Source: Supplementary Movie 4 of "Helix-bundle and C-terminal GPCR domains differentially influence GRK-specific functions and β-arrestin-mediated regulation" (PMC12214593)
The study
The authors compare two receptors, the β2 adrenergic receptor (b2AR) and the vasopressin receptor 2 (V2R), and chimeras with swapped C-termini. They ask how the transmembrane helix-bundle and the C-terminus each affect receptor phosphorylation by GRK kinases, β-arrestin binding and shape, ERK1/2 signalling and receptor trafficking.

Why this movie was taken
It is the example for unmodified V2R, one of four movies, one per receptor variant. Live HEK293 Control cells (normal GRK levels) were transfected with V2R-CFP (blue, receptor), β-arrestin2-YFP (green) and Rab5-mCherry (red, early endosome marker). Overlapping colours mix, for example blue with red gives magenta. Single panel, laser scanning confocal, 63x water objective. One image every 30 s, 31 frames; the printed clock runs from -90 s to 810 s. The agonist (0.1 µM; AVP is the V2R ligand used in the paper) was added at 0 s, after the fourth frame. Scale bar 10 µm.

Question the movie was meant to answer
Does the distribution of receptor, β-arrestin2 or Rab5 signal, or their overlap, change after agonist addition, and if so when and where?

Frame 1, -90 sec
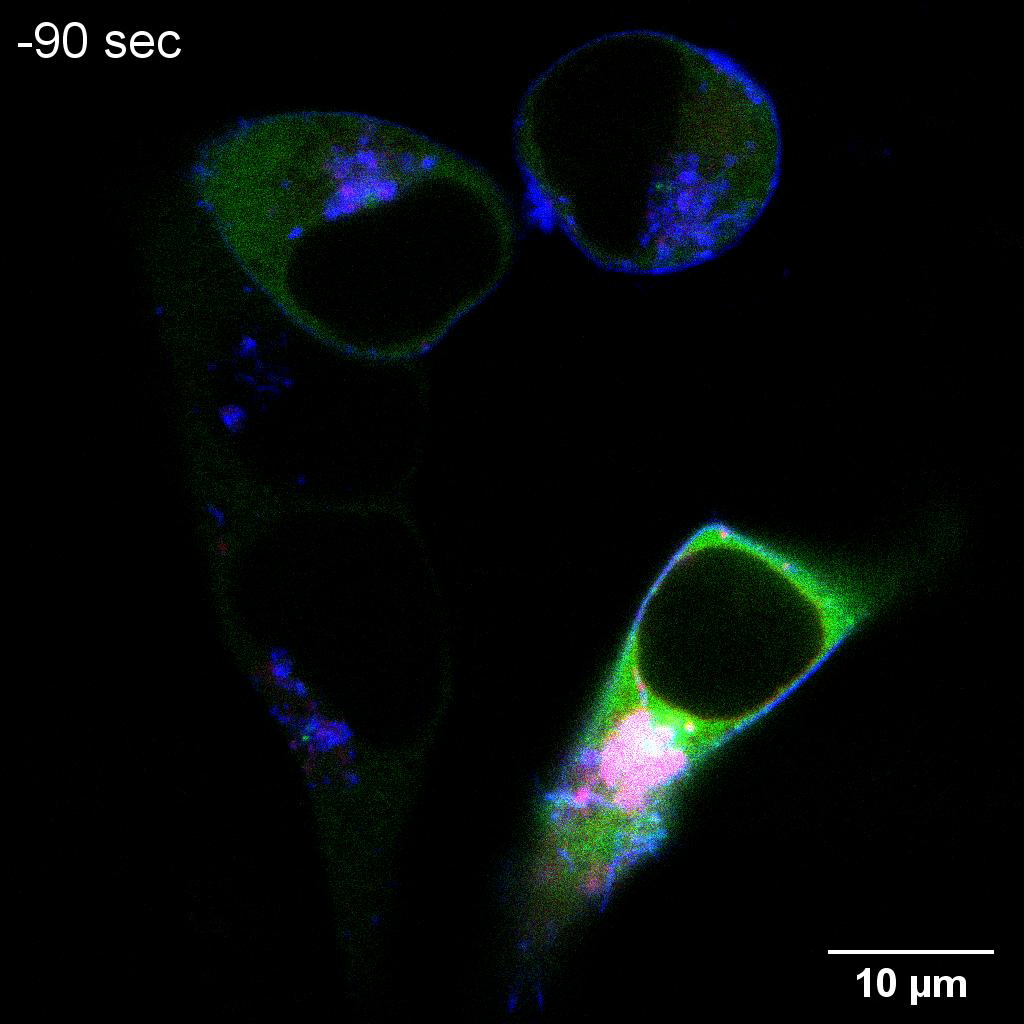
These HEK293 cells carry the three parts of a receptor desensitisation and uptake pathway: V2R, β-arrestin2 and Rab5-marked early endosomes. From other work, vasopressin activates V2R, which couples mainly to Gs. GRKs then phosphorylate its serine/threonine-rich C-terminus, and β-arrestin2 docks there, blocks further G-protein coupling and links the receptor to clathrin and AP2 for endocytosis. V2R typically holds arrestin tightly enough to carry it into endosomes. Adding agonist will test whether, and how quickly, arrestin moves to the receptor and both reach Rab5 compartments.

Before agonist, the pathway looks largely at rest. V2R lines the plasma membrane, while β-arrestin2 fills the cytosol without clear enrichment at the surface and is kept out of the nuclei, consistent with its known nuclear export. The cells also hold much V2R inside, in clusters beside the nucleus, probably a mixture of newly made receptor in the secretory pathway and constitutively internalised receptor. In the strongest expresser, this cluster overlaps heavily with Rab5 and partly with arrestin. High expression may have enlarged or crowded its endosomes, and near-saturated signal makes that overlap a poor baseline. The neighbouring cells make far less arrestin and Rab5, so responses may be easiest to judge at the plasma membrane and in the cytosol.

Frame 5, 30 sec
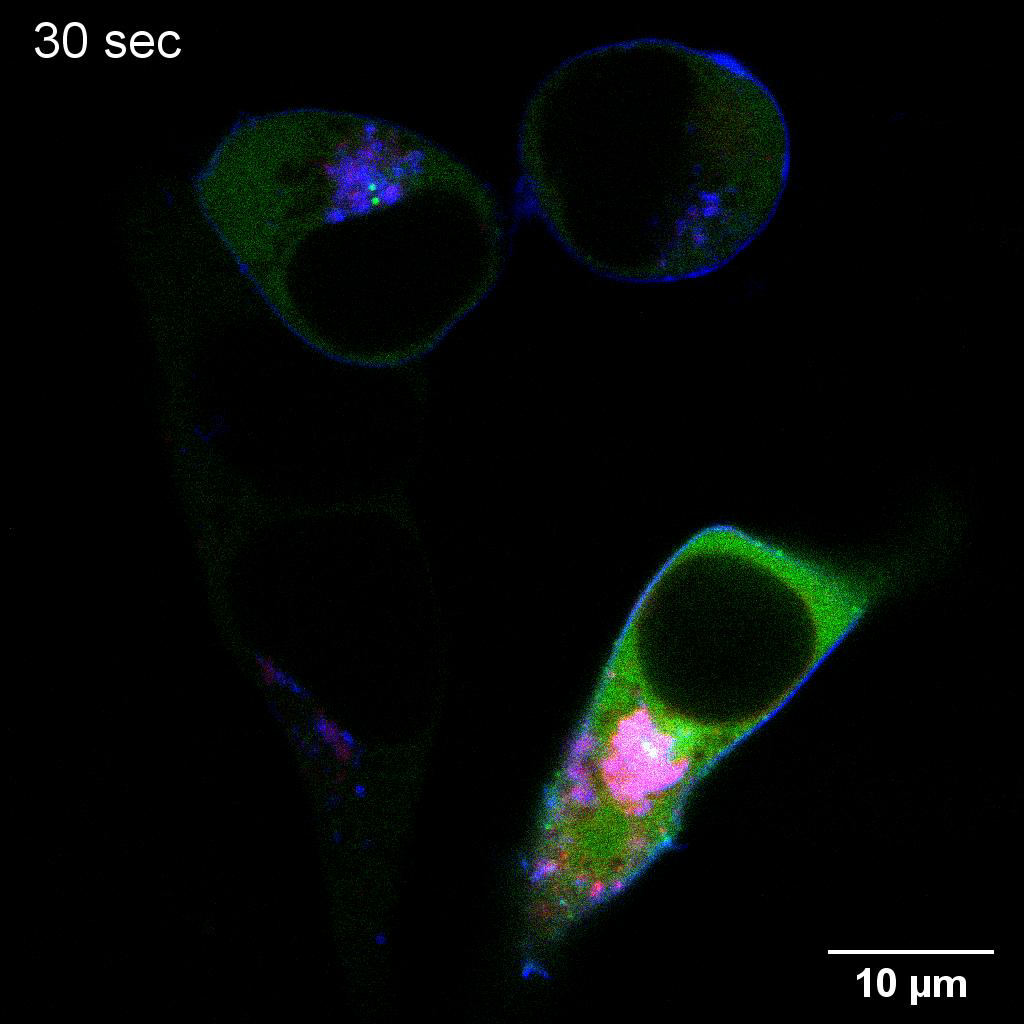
Thirty seconds after agonist, V2R still lines the plasma membrane and most β-arrestin2 remains in the cytosol, so the cells show no clear shift of arrestin to the receptor. Receptor activation and Gs signalling may already be under way, but this assay cannot see them; it detects arrestin only once enough phosphorylated receptors have bound it. Cytosolic arrestin has dimmed by about 15–25% in all three brighter cells, but the diffuse Rab5 of the strongest expresser dims by about 13–15% in the same step, so most of that drop need not be recruitment. A few receptor–arrestin spots along the strongest expresser's edge might be early recruitment, but its edge already showed some overlap before agonist.

The three pre-agonist frames stay steady, which supports a resting baseline. After addition, V2R clusters shrink or vanish in several cells and new Rab5 structures appear in the strong expresser, all in one step; a focus shift explains this better than trafficking.

In the upper left cell, one sharp arrestin dot beside the nucleus precedes agonist, with a blurred partner next to it at -30 and 0 s. Both are now sharp and lie about 0.9 µm apart, and the strongest expresser shows a similar pair. They are probably the paired centrioles, where β-arrestin2 is known to localise (PMC2579577), brought into focus by the same shift rather than formed by agonist.

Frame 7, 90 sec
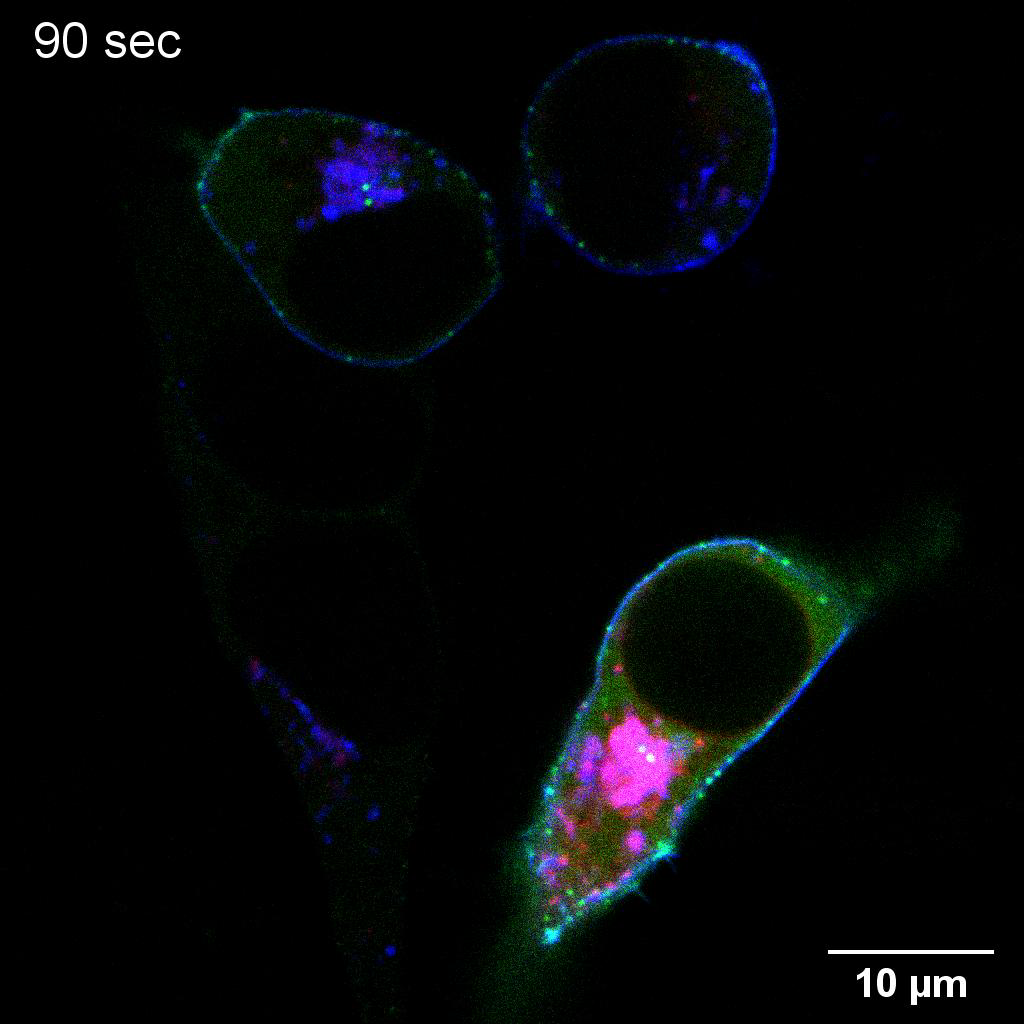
The activated V2R is now pulling β-arrestin2 out of the cytosol and onto the plasma membrane. Recruitment starts by 60 s, patchily along the cell edges, and by 90 s arrestin dots the receptor-lined surface of all three brighter cells while their cytosol dims. Surface gain matched by cytosolic loss argues against bleaching or focus drift. The delay probably reflects agonist mixing and binding, then GRK phosphorylation of the C-terminus.

Arrestin gathers in discrete spots although V2R lines the membrane more continuously, so receptor–arrestin complexes are probably clustering in clathrin-coated pits, which are unlabelled here. Most spots lack Rab5 and V2R remains at the surface, so delivery to early endosomes is not yet evident.

As cytosolic arrestin falls, the strong expresser's perinuclear cluster loses most of its arrestin signal, so the earlier overlap there was probably mainly surrounding cytosolic arrestin. Paired dots persist there and in the upper left cell, fitting centrioles.

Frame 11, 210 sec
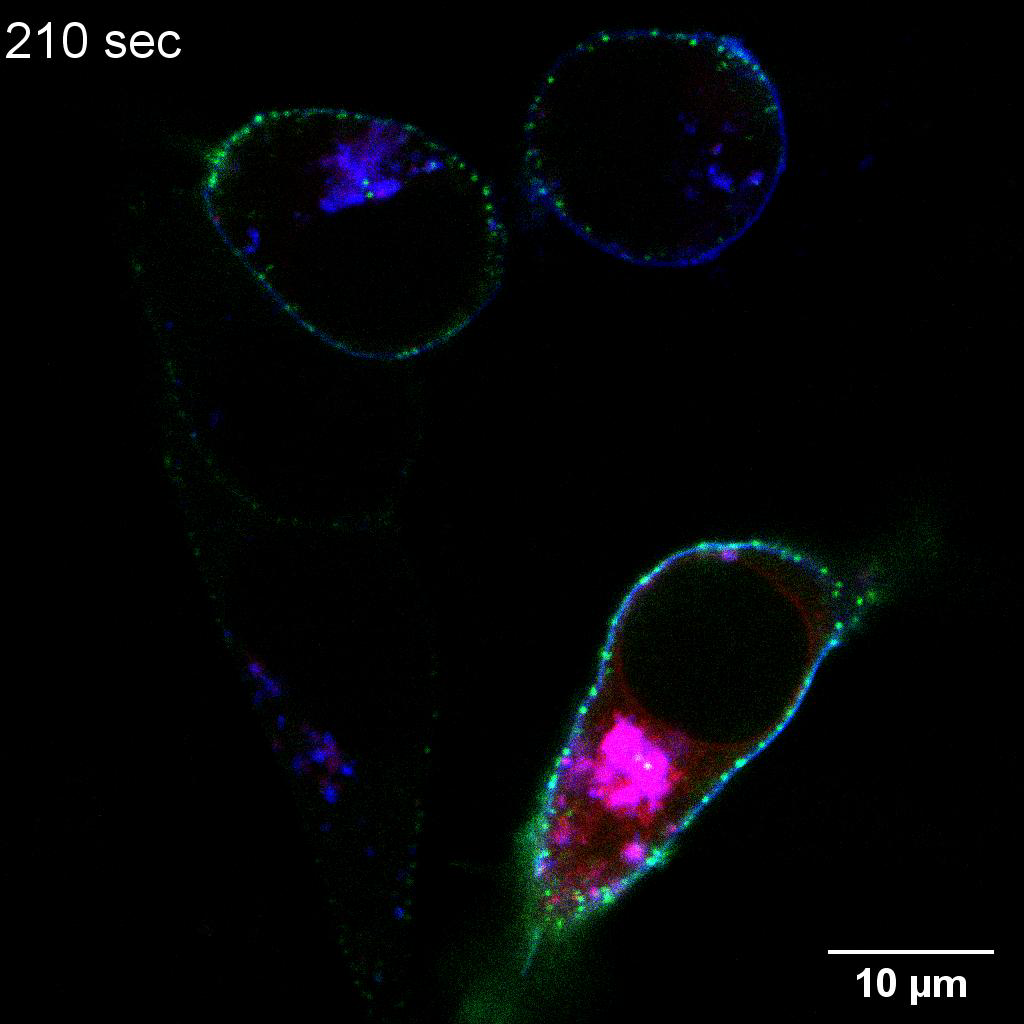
The activated V2R has now drawn nearly all visible β-arrestin2 out of the cytosol. The upper left cell is largely cleared by 120 s, while the strong expresser, with a larger pool, takes until about 150–180 s. Its diffuse Rab5 haze remains, so the loss is specific to arrestin. Even the faint, elongated cells gain arrestin dots along their edges. Further recruitment is probably limited by arrestin supply, since V2R still lines much of the membrane.

The surface spots become brighter and more numerous, forming a beaded outline. This fits continued loading of receptor–arrestin complexes into clathrin-coated pits, with the V2R tail holding arrestin firmly.

By 180–210 s, a few arrestin spots lie just inside the edge, notably in the two upper cells. They may be newly pinched-off vesicles, but obliquely cut membrane could look the same. They show no clear Rab5, and the perinuclear V2R–Rab5 cluster gains no arrestin, so arrival at early endosomes is still unproven.

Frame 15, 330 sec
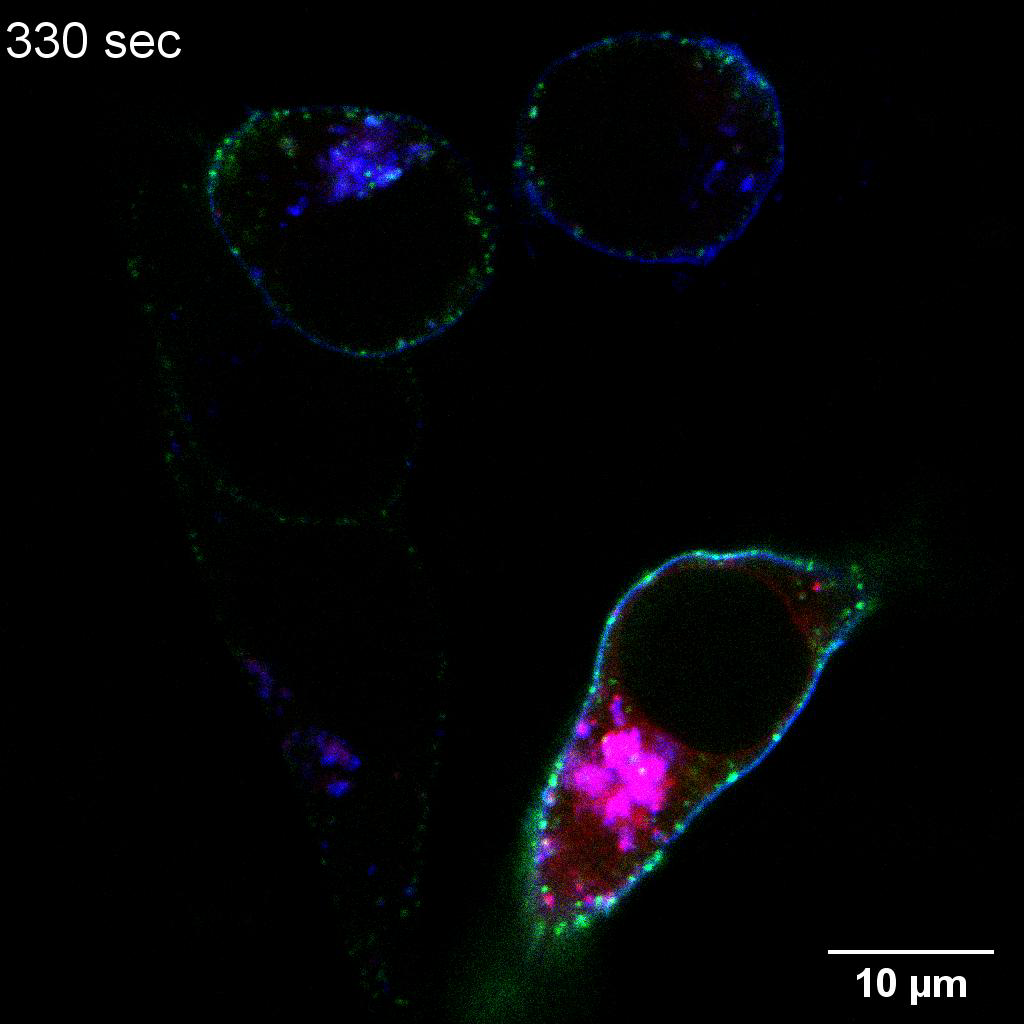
The cells are now internalising receptor–arrestin complexes. In the upper left cell, arrestin spots that sat along the edge at 210 s appear progressively deeper through 270–330 s, and the perinuclear V2R cluster gains them: it holds little arrestin beyond the paired dots at 210 s but about a dozen spots by 330 s, with its arrestin signal more than doubled. The beaded outline becomes uneven. Spots this deep are hard to explain as obliquely cut membrane, so endocytic vesicles are now the better reading. AVP is a peptide that crosses membranes poorly, so these complexes probably formed at the surface and were carried inward, perhaps along microtubules.

This cluster carried weak but clear Rab5 before any arrestin arrived, so the incoming complexes are reaching a region that contains early endosomes. This is the first good hint of early endosome entry, although the cluster also holds older receptor and vesicles may only be docking there. The strong expresser also gains small arrestin dots in its cytoplasm from about 270 s. Spots near its narrow end combine V2R, arrestin and Rab5, but they were about as common at 90–150 s, with membrane cut close by, so they add little. Its large V2R–Rab5 cluster still gains little arrestin.

Diffuse cytosolic arrestin has not returned, so arrestin probably stays bound during uptake, consistent with V2R's stable tail interaction. Much V2R remains at the surface, so internalisation is partial.

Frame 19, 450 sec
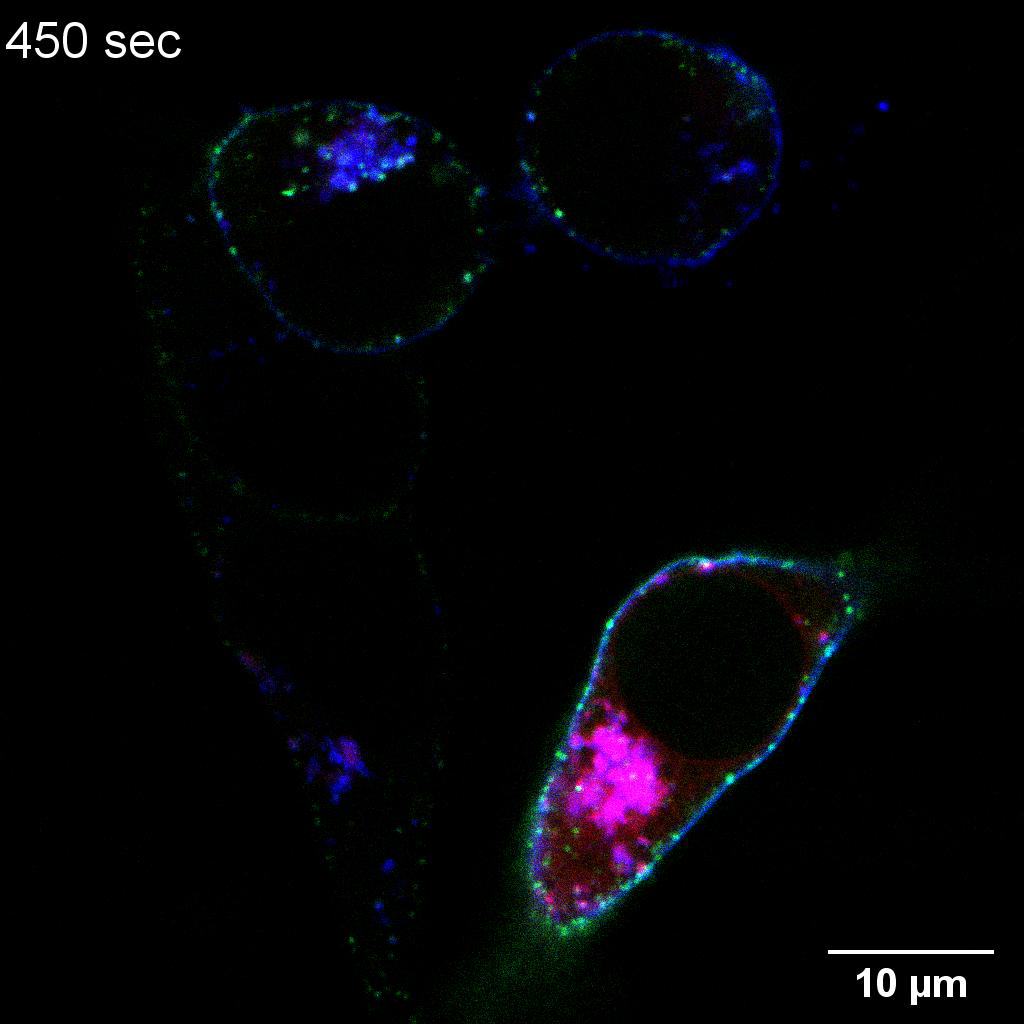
The cells keep carrying receptor–arrestin complexes inward, and more of them reach Rab5-containing regions. In the upper left cell, the surface loses more arrestin while receptor–arrestin dots collect in the perinuclear V2R cluster, whose arrestin signal rises by about half between 330 and 450 s, probably through inward transport. Rab5 is weak there but present across the cluster, so early endosomes are a likely destination, though the arrestin-rich points are not visibly richer in Rab5 than their surroundings.

In the strong expresser, a V2R–Rab5 body in the thin cytoplasm between nucleus and plasma membrane, seen there at 150–210 s and then lost, shows again from 360 s, and arrestin overlaps it at 360 and 450 s but only weakly at 420 s. This fits contact between incoming vesicles and an endosome already in the area rather than one formed by uptake, and the adjacent membrane could supply some of the overlap. Its large cluster gains its first few arrestin points beyond the paired dots from about 390 s.

Arrestin remains punctate rather than returning to the cytosol, which further supports its continued association with internalised V2R. The strong expresser still has a continuous V2R-lined surface studded with arrestin, so uptake is slower or less complete there, perhaps because receptor abundance exceeds endocytic capacity.

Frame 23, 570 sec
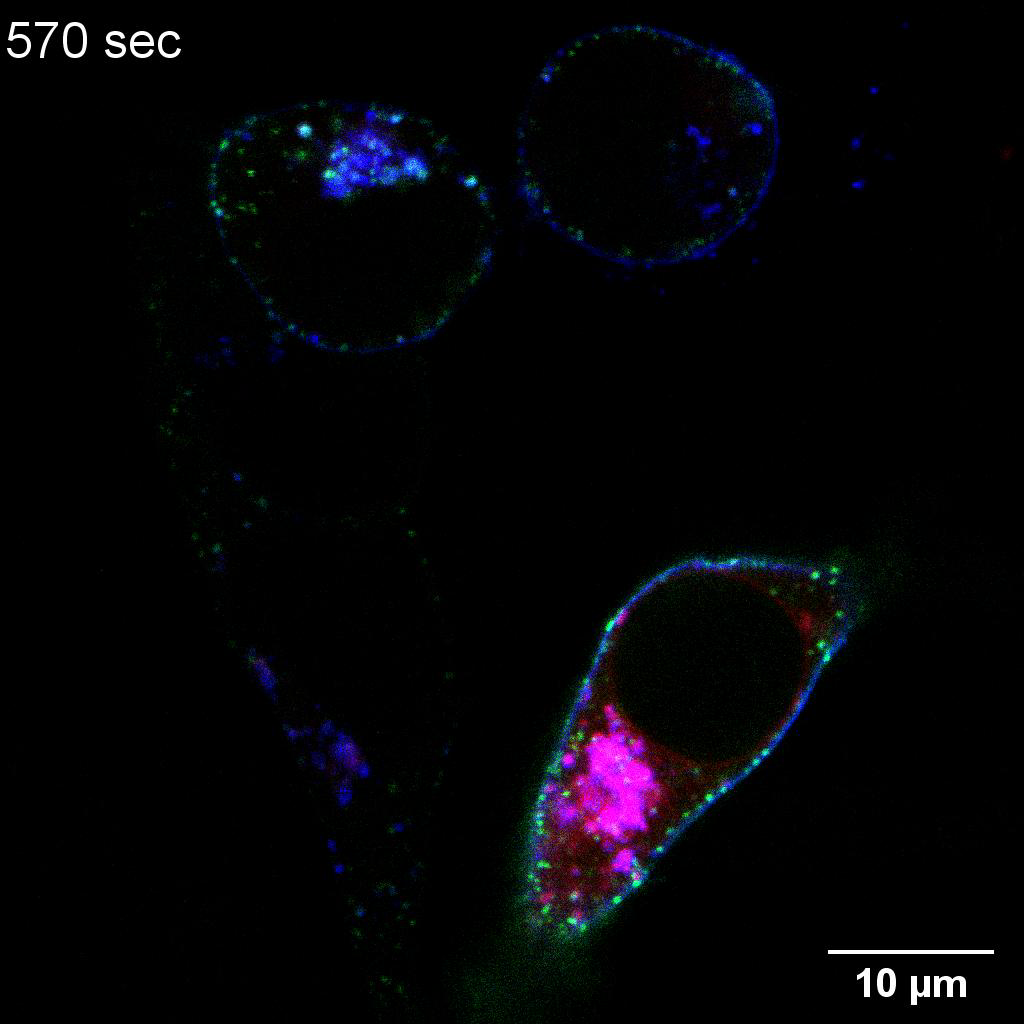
The cells are gathering internalised V2R–arrestin complexes into brighter, larger compartments. In the upper left cell, arrestin increasingly overlaps the perinuclear V2R cluster, where it forms an elongated body along the nuclear side at 510–540 s. A separate compact body beside the cluster carries strong receptor and arrestin signals from 510 s and persists to 570 s. It also carries Rab5, clearly at 540–570 s and well above that of equally labelled surface spots, so this is probably an early endosome that has taken up receptor with arrestin still attached. Homotypic endosome fusion probably contributes to such bodies, though vesicles moving into focus could add to them, and the number of small spots has not visibly fallen. The surface outline becomes fainter and more broken. Another receptor–arrestin structure appears between cluster and plasma membrane at 510 s and lies nearer the edge afterward, so traffic need not run only inward.

The strong expresser gains arrestin dots inside both ends, and its large V2R–Rab5 cluster is now receiving arrestin too: the cluster shows roughly 15–20 points at 540–570 s, where little more than the paired dots stood out after the cytosol cleared. Incoming endocytic vesicles probably supply them, although saturated V2R and Rab5 hide which compartment they occupy. The V2R–Rab5–arrestin overlap beside the nucleus fades by 510 s, so that contact was brief or moved out of focus. The surface still holds abundant receptor.

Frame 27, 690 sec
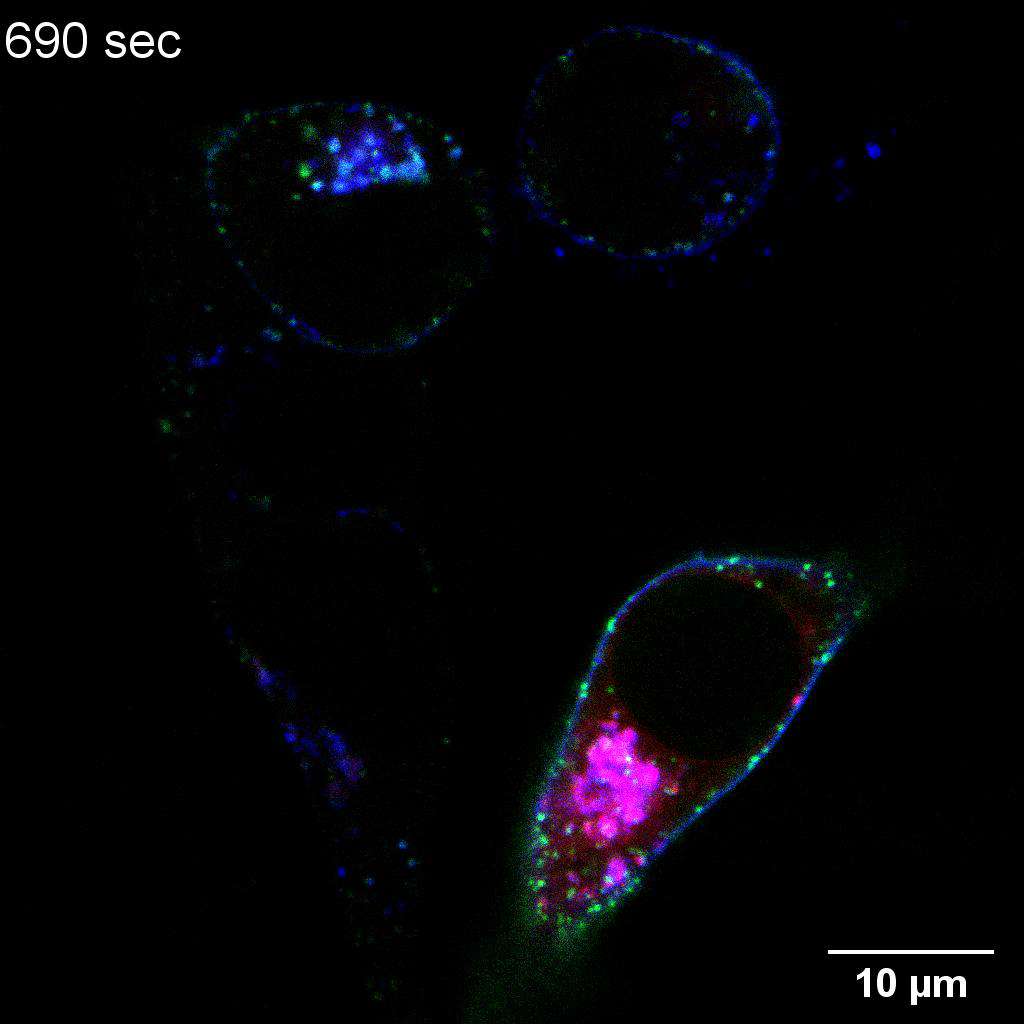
The cells keep delivering receptor–arrestin complexes into Rab5-containing regions. In the strong expresser, small points combining V2R, Rab5 and arrestin become brighter within the large perinuclear cluster, whose mean arrestin signal is about 40% higher at 690 s than at 570 s, although individual points change. The cytosol of this cell stays cleared, so diffuse arrestin cannot explain the gain; arriving endocytic vesicles probably do, either fusing with the endosomes there or docking beside them. The points now tend to sit where Rab5 is brighter, but near-saturated V2R and Rab5 still limit certainty. A bright triple-labelled spot beside the smaller cluster stands out only at 660 s, so it shows contact rather than lasting delivery.

In the upper left cell, the compact Rab5-bearing body beside the cluster remains bright to 600 s, then fades by 660 s, through movement out of focus or merging. Peripheral arrestin dots become sparse by 690 s while arrestin marks more of the perinuclear V2R cluster, continuing the inward gathering. Surface V2R in this cell is now about a third lower than at 60–240 s, while its internal cluster has not dimmed, so receptor itself is leaving the membrane and bleaching cannot account for the loss.

The strong expresser's side membranes carry roughly 40% less arrestin than at 240 s, but V2R still lines them continuously. Diffuse arrestin has not returned, fitting stable binding to V2R after uptake.

